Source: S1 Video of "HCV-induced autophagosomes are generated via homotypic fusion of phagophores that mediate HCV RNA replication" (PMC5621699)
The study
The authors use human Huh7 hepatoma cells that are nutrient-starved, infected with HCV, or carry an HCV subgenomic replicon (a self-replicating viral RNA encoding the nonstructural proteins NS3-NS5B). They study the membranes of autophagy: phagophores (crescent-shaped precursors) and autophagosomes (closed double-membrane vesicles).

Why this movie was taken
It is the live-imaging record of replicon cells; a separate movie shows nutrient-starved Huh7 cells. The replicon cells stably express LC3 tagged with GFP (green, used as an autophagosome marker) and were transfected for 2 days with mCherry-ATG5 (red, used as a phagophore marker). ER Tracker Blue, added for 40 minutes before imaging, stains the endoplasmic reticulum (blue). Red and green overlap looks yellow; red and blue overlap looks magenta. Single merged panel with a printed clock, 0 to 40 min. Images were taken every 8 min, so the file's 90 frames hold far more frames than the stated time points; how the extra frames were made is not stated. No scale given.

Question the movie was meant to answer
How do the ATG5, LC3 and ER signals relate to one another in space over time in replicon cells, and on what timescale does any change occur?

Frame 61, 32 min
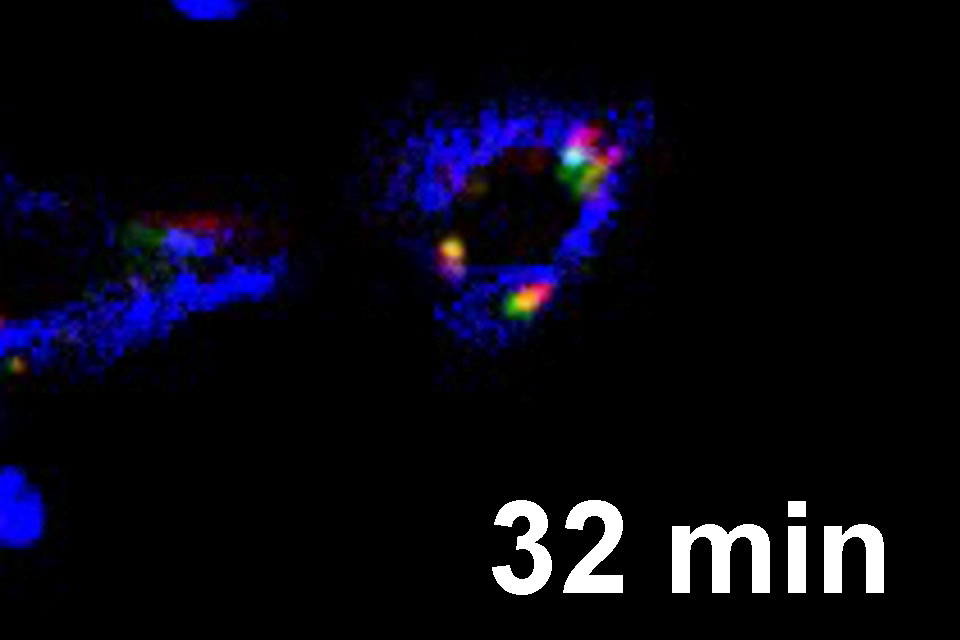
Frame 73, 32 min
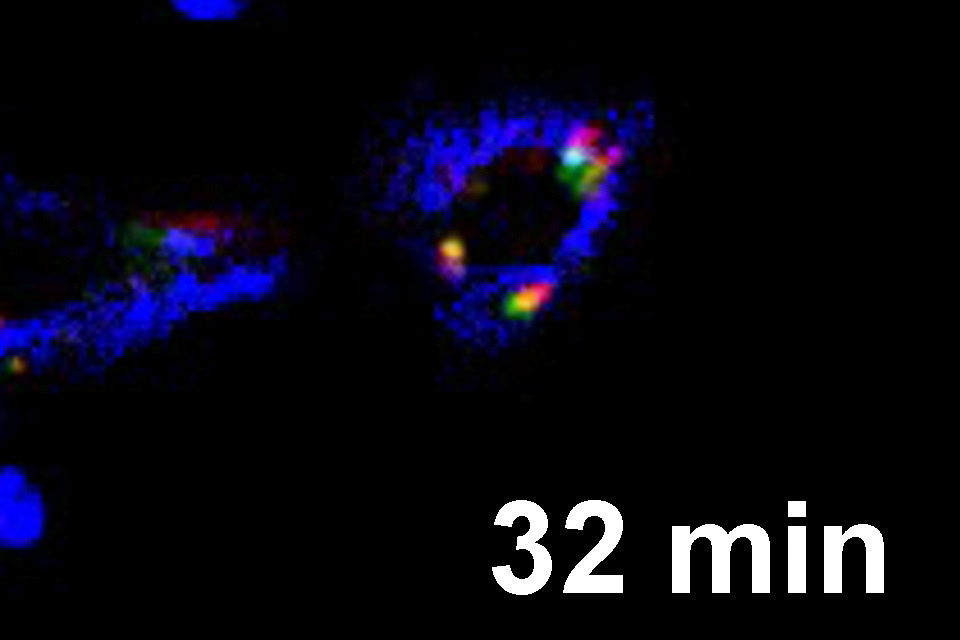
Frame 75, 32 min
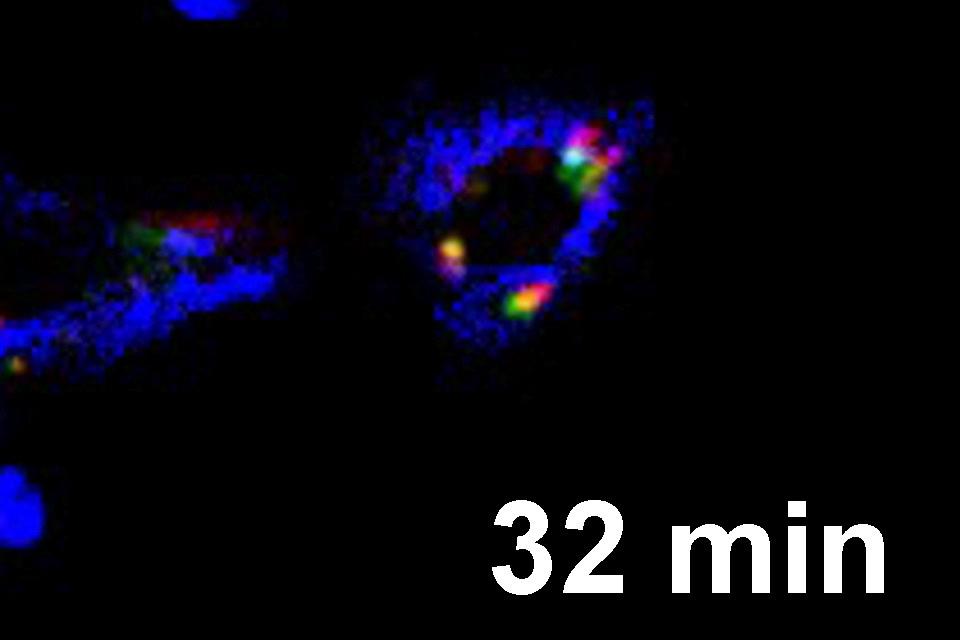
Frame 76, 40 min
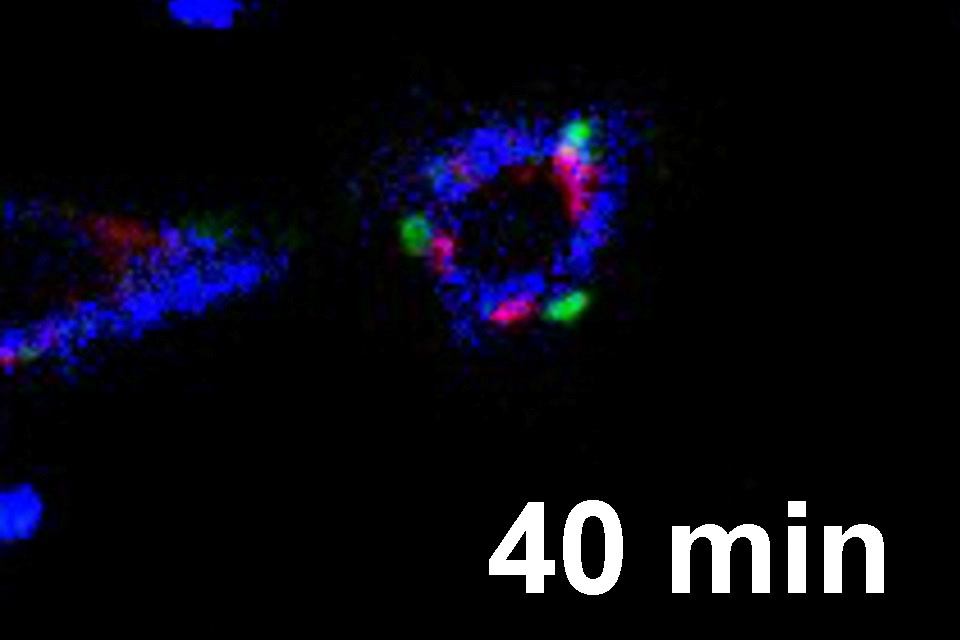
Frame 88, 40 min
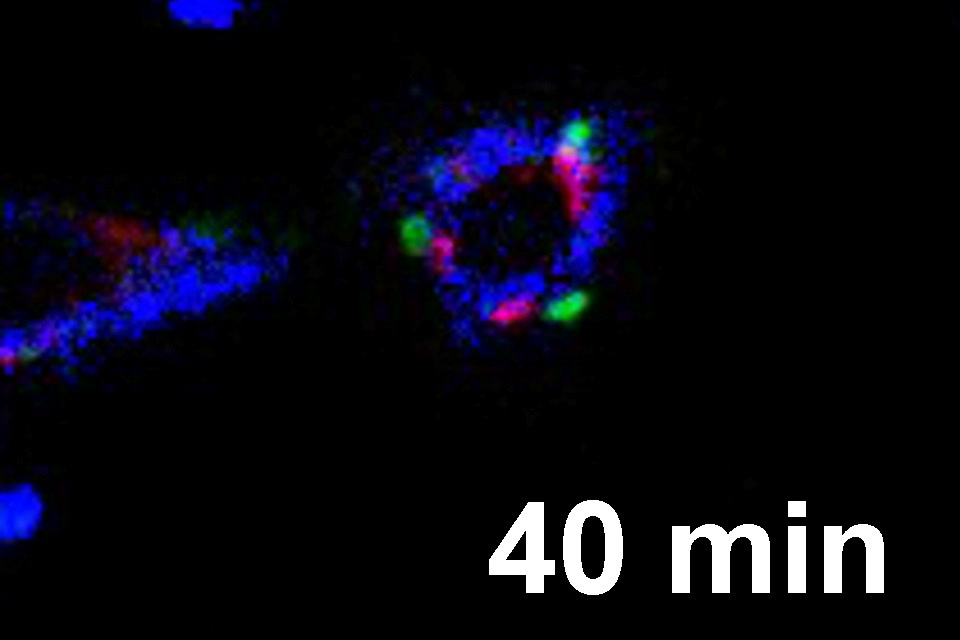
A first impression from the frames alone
LC3 and ATG5 part as two whole bodies instead of ATG5 fading from LC3 membrane. Seen: the two markers overlap at 24 min and partly at 32 min. At 40 min they lie side by side at two sites, each body nearly free of the other marker. The gap is about half a nuclear width at the elongated focus, where the two bodies have similar size and tilt and have moved opposite ways. Known: the ATG5 complex usually disperses from membrane that keeps LC3. Inference: a mixed cluster may split into an LC3-bearing autophagosome group and a reusable ATG5-bearing formation site, which simple maturation does not predict. Movement between exposures or a channel assembly error could imitate it, and it appears at only one time point.

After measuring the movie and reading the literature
Marker split rests on reused image content
Two autophagy markers do sit apart in the last picture, but the movie's cell background is the same image at several clock times and the last green picture resembles the first red one, so the movie is not a sound record of one mixed body splitting in two.

ATG5 marks the membrane on which an autophagosome is made, and LC3 stays on the finished vesicle, so ATG5 should leave while LC3 remains. The first reader saw instead two compact bodies, one red and one green, as if a mixed cluster had split.

What cannot be tested comes first: there are no raw channels or timestamps, and the paper's Methods give no live-imaging protocol. The separation is seen at 2 of 3 sites, in one cell, in one of six stills; each still is held for 15 frames. Within those limits the description is right. Green lying in red falls from 1.00 to 0.01 at the elongated focus and from 0.99 to 0.03 at the flank focus between 24 and 40 min; the large site parts only partly, 0.43. The elongated pair match in size and tilt.

The stills are not independent, however. ER texture at 0, 16 and 40 min is the same image (r 0.88-0.92), and so is that at 8 and 32 min (0.935); every other pair stays at or below 0.22 after alignment. Living ER does not return to the same grain. The 0-min still also carries a featureless patch where the printed Fig 4B panel shows a green body.

Whether the markers are affected too is less certain. The 40-min green image resembles the 0-min red one: neighbour-cell shape 0.94 against 0.36 for red at 40 min, and both displaced bodies match red 0-min bodies at 0.98. Fine grain looked decisive at first, but a full check weakened it: 8 of 30 cross-time pairs pass, exactly those sharing an ER image, so leakage of blue through compression may contribute. In pixels with little blue, red 0/green 40 remains the strongest pair, 0.50 against 0.30. The elongated body's inner texture is not decisive.

My conclusion covers this movie only. It reuses image content across times, and the 40-min red-green layout is probably (about 80%) not a simultaneous measurement. How that arose is unknown. A real separation with only the ER image reused stays possible. Even then, a reusable ATG5 site is not shown, since the movie ends at the split. The 16 and 24 min overlap is also unsafe, because green is nearly a scaled copy of red.

The starvation movie shows 3 of 3 foci parting over a nearly fixed background, so it does not confirm independently. The paper reports and plots the separation itself. Its fixed replicon cells show mainly overlap, and its model has no lasting ATG5 body. The nearest other paper opened finds ATG5 without LC3B at HCV replication sites, without live imaging.

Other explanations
1. Only the ER image was reused and red/green at 40 min are real. For: blue is the only channel whose repetition is secure; shared grain could be blue leaking through compression. Against: neighbour shape, body shapes and low-blue grain tie green 40 to red 0. About 15%; it would then be either 2 or 3. 
2. Ordinary maturation, LC3 vesicle leaving an ATG5/ER site (authors' reading). For: Fig 4C, more than 10 puncta. Against: one still, as above. About 10% as shown by this movie. 
3. Split of a mixed cluster with a lasting, reusable ATG5 site (first reader). No reuse of the site is seen: the movie ends at the split. About 3-5%. 
4. Cell or organelle movement between sequential exposures. For: the neighbour's red and green are also displaced at 40 min by tens of px. Against: green bodies are displaced from red in different directions, so no single shift fits (best 0.37). About 5%. 
5. Bleed-through or channel sharing behind the 16 and 24 min overlap: green is about 0.83-0.84 of red, r 0.94 and 0.98, grain 0.82 and 0.80 after blue removal in the neighbour. True overlap plus compression also possible. 
6. Codec carry-over: plausible for the starvation movie's dim background; unlikely for bright ER texture that vanishes and returns.

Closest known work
Nearest: the source PMC5621699 (opened): same separation, read as autophagosome leaving phagophore/ER; what differs is only the idea of a persistent, reusable ATG5 body, which the movie does not test. PMC6171931 (opened in passages): in HCV-infected cells ATG5-12/16L1 sits at replication sites without LC3B recruitment; fixed cells, no splitting. PMC9562894 (opening of abstract only): omegasomes grow, shrink and vanish on completion. PMC4358838 and PMC3171170 (openings only): homotypic fusion of ATG16L1 precursors, no marker split. Left as new: nothing supported.

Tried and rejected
Single global channel shift: rejected (best 0.37). Grain as sole proof that green 40 came from red 0: withdrawn, because 8 of 30 cross-time pairs pass, all sharing an ER image. Elongated-body texture as proof of copying: not decisive (0.831 against 0.825). Red 40/green 8 reuse: shape 0.82 but grain 0.04-0.06, not supported. Red 8/green 32 reuse: shape 0.96 but low-blue grain only about 0.2, left open. Full reversal of green in time: not supported. Static background in the starvation movie as proof of reuse: left open (compression). One script failed on a missing library and was rerun as a check.

